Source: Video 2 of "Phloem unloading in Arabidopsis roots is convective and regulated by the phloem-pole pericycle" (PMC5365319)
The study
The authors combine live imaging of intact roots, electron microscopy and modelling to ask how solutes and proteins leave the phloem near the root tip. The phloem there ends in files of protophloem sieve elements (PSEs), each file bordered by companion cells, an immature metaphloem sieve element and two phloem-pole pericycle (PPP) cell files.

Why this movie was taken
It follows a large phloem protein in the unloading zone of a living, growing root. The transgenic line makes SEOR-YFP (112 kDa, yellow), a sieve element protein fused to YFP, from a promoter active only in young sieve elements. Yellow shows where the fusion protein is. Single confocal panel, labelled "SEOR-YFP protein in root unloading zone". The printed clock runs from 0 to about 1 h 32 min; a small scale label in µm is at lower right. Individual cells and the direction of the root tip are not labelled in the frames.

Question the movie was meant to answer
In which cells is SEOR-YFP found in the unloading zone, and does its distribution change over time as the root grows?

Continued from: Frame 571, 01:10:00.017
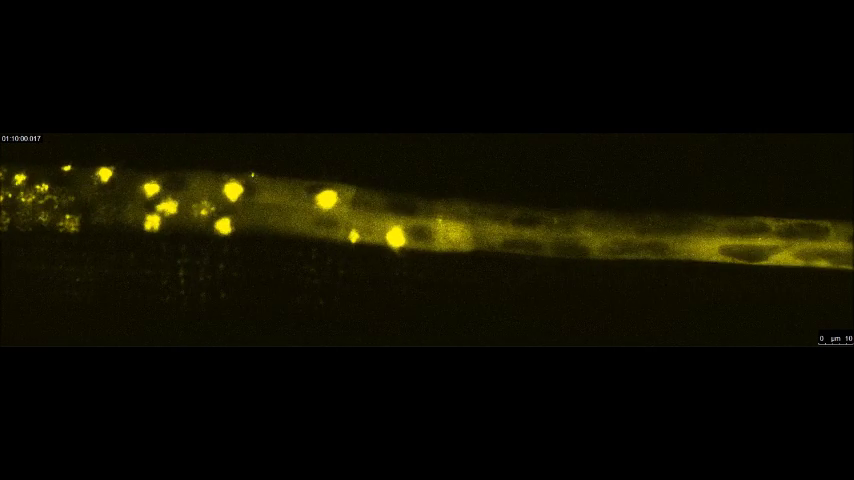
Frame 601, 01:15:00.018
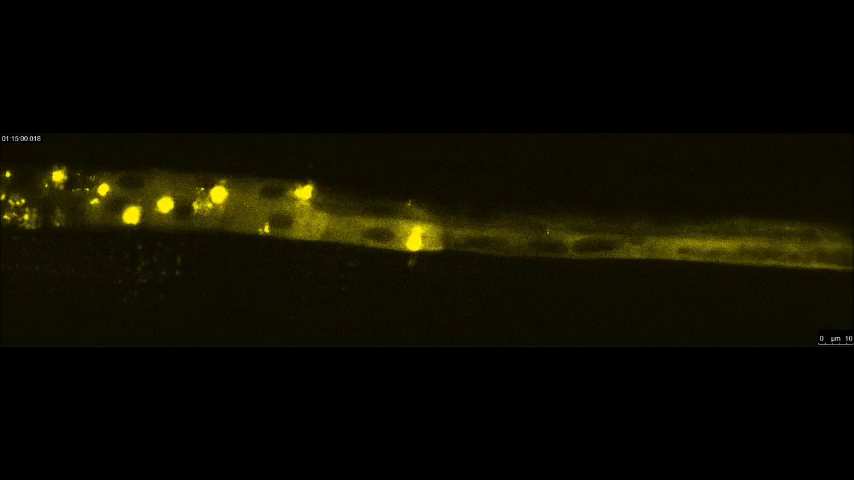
The older PPP cells carry SEOR-YFP bodies right up to probable cross walls, and a second body now confirms that such a boundary stops them. The large body there passes a dark oval and runs about 16 µm shootward relative to the boundary, mostly by 01:11:30, then stays just short of it for over three minutes. Diffuse protein drops sharply across the same line, as at another boundary nearer the PSE, so soluble exchange between successive PPP cells is probably slow too.

Near that second boundary, one large body moves roughly 10 µm tipward within a minute and holds, then returns about 16 µm past its oval by 01:15, ending ragged beside the boundary. A smaller body breaks into loose pieces, covers some 25 µm tipward by 01:13, then drifts partly back. Reversals like these continue to favour motors on actin.

Two bodies closer to the PSE join by 01:14 and form one rounded mass by 01:15, a better candidate for fusion, though overlap is possible. The tissue outside PPP shows no convincing gain.

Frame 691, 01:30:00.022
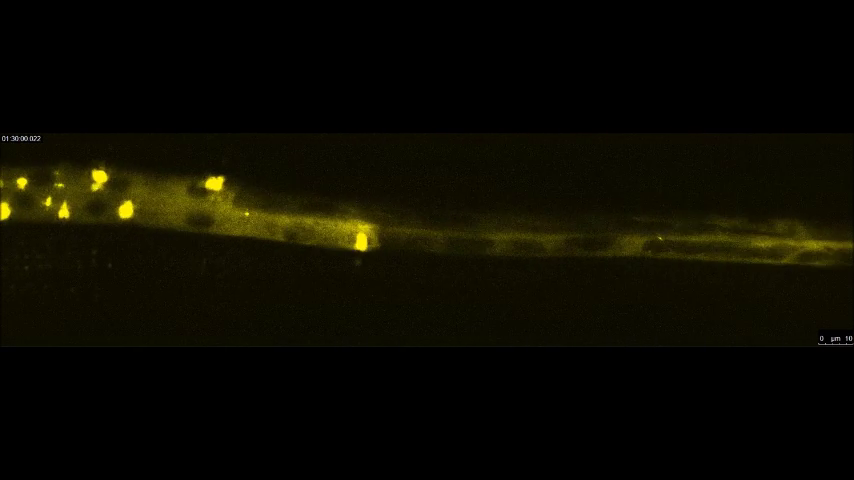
The older PPP cells keep their SEOR-YFP bodies moving but penned between the same probable cross walls. The large body at the shootward boundary backs off about 17 µm tipward by 01:17:30, returns most of that way by 01:20, then makes a still longer trip of roughly 22 µm tipward by 01:23 and is back near the wall by 01:25:30, without crossing. The body at the boundary nearer the PSE does much the same, including a 12 µm shootward run between 01:20 and 01:22. The drop in diffuse protein follows both boundaries, so exchange of soluble protein between successive PPP cells still looks slow.

Two assemblies loosen, one of them reversibly. A compact body turns granular by 01:25 but is compact again by 01:28 to 01:29, while a neighbouring loose mass trails pieces, then gives way to small clumps. Bodies nearby stay compact, which favours genuine, reversible loosening, though depth may differ.

Growth continues: the two boundaries draw roughly 15% farther apart. Diffuse signal in the oldest PPP rises and fades as its ovals sharpen and blur, probably through focus. No outward spread appears, although the PSEs and leading edge remain out of view.

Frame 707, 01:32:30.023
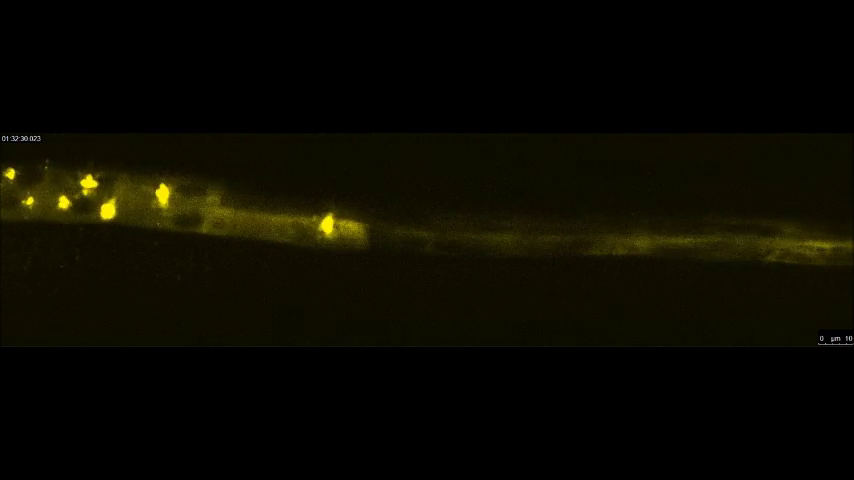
The older PPP cells are still driving their SEOR-YFP bodies in separate bursts as the movie ends. The body at the boundary nearer the PSE barely moves until 01:31:30, then slips between two dark ovals and runs about 12 µm tipward relative to that boundary, mostly in the last 30 seconds, remaining lobed. The body at the shootward boundary backs away about 9 µm by 01:31:30, then returns roughly 3 µm. Their different timing and the small reversal again favour motors on actin over shared flow. Neither crosses its probable wall, and diffuse protein still drops sharply at the shootward one.

Overall, SEOR-YFP occupies the PSE and, far more visibly, PPP, with no convincing entry into tissue beyond. Its main redistribution was the early stepwise filling of younger PPP cells, first one cell by 4:30 and then a longer stretch of both files by 14:00, followed by assembly and mixing. The first step coincided with loss of diffuse protein from the adjacent PSE stretch, which supports PPP as the destination for unloaded protein, with passage through plasmodesmata the likeliest route. The crossing itself was not resolved, and late promoter activity or a local focus change is not excluded.

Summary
Protophloem sieve elements (PSEs) deliver sap near the root tip, where its contents must pass into neighbouring cells. At time zero, SEOR-YFP forms small bodies in the PSE file and much larger aggregates plus diffuse protein in phloem-pole pericycle (PPP). Because the promoter is meant to be active only in young sieve elements, the PPP protein probably arrived through plasmodesmata as single molecules or small complexes.

Younger PPP filled in two steps. One file's next tipward cell filled dimly between about 2:30 and 4:30, while the adjacent PSE stretch lost most of its diffuse signal. From about 8 to 14 minutes a further stretch of both files filled, moving the edge of one file about 24 µm tipward. Puncta appeared in the first cell from about 6:30 and multiplied in the later ones from 15 to 17 minutes; some gathered into coarser bodies by 27 minutes, suggesting assembly after arrival. Throughout, aggregates in older PPP cells moved in bursts, stalled and reversed, probably on actin, without crossing probable cross walls. The tissue stretched and slid tipward as the root grew. No further cell visibly filled before the leading edge left view, by 1 h 10 min.

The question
The movie answers the question partly. The location is fairly clear: SEOR-YFP occupies the PSE file and, far more visibly, PPP, as the opening frames and 19:30 and 43:00 show. Tissue outside shows no measurable gain; its faint speckles may be scattered light. The distribution does change, through the stepwise filling seen by 4:30 and 14:00, then assembly and mixing, but confinement to PPP persists through 1:32:30.

The first step, with PSE loss and PPP gain side by side, is the closest this movie comes to showing transfer. Late promoter activity, entry from older PPP cells or a local focus shift could still explain the steps. A single plane without cell outlines cannot exclude weak signal elsewhere, and the PSEs leave view by about an hour.

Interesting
1. PPP cells filled in batches rather than continuously, suggesting pulsed release from the PSE. Confidence is moderate: two steps occurred here, and in another movie of the study a PSE file brightens, adjoining PPP cells then fill, and their protein later clumps. Batch unloading from PSE into PPP is also the accepted description (PMC8879574). Volumetric imaging with a wall marker, a promoter reporter confined to the nucleus and inducible callose closure of PSE–PPP plasmodesmata would test it for this protein.

2. SEOR-YFP aggregates move both ways and reverse around dark ovals, most clearly at 53–56 minutes and 1:00–1:02. Motors on opposed actin tracks are likely, with moderate to high confidence in active movement but less in the motor. Latrunculin, myosin XI mutants and actin co-labelling would test it; a nuclear marker would identify the ovals.

3. Diffuse protein drops sharply between successive PPP cells, visible at 1:02:00 and 1:32:30. Large proteins may enter PPP from the PSE more easily than they pass along PPP. Confidence is moderate, because depth or delivery could differ. Photobleaching or photoactivating a single PPP cell, with wall staining, would measure exchange.

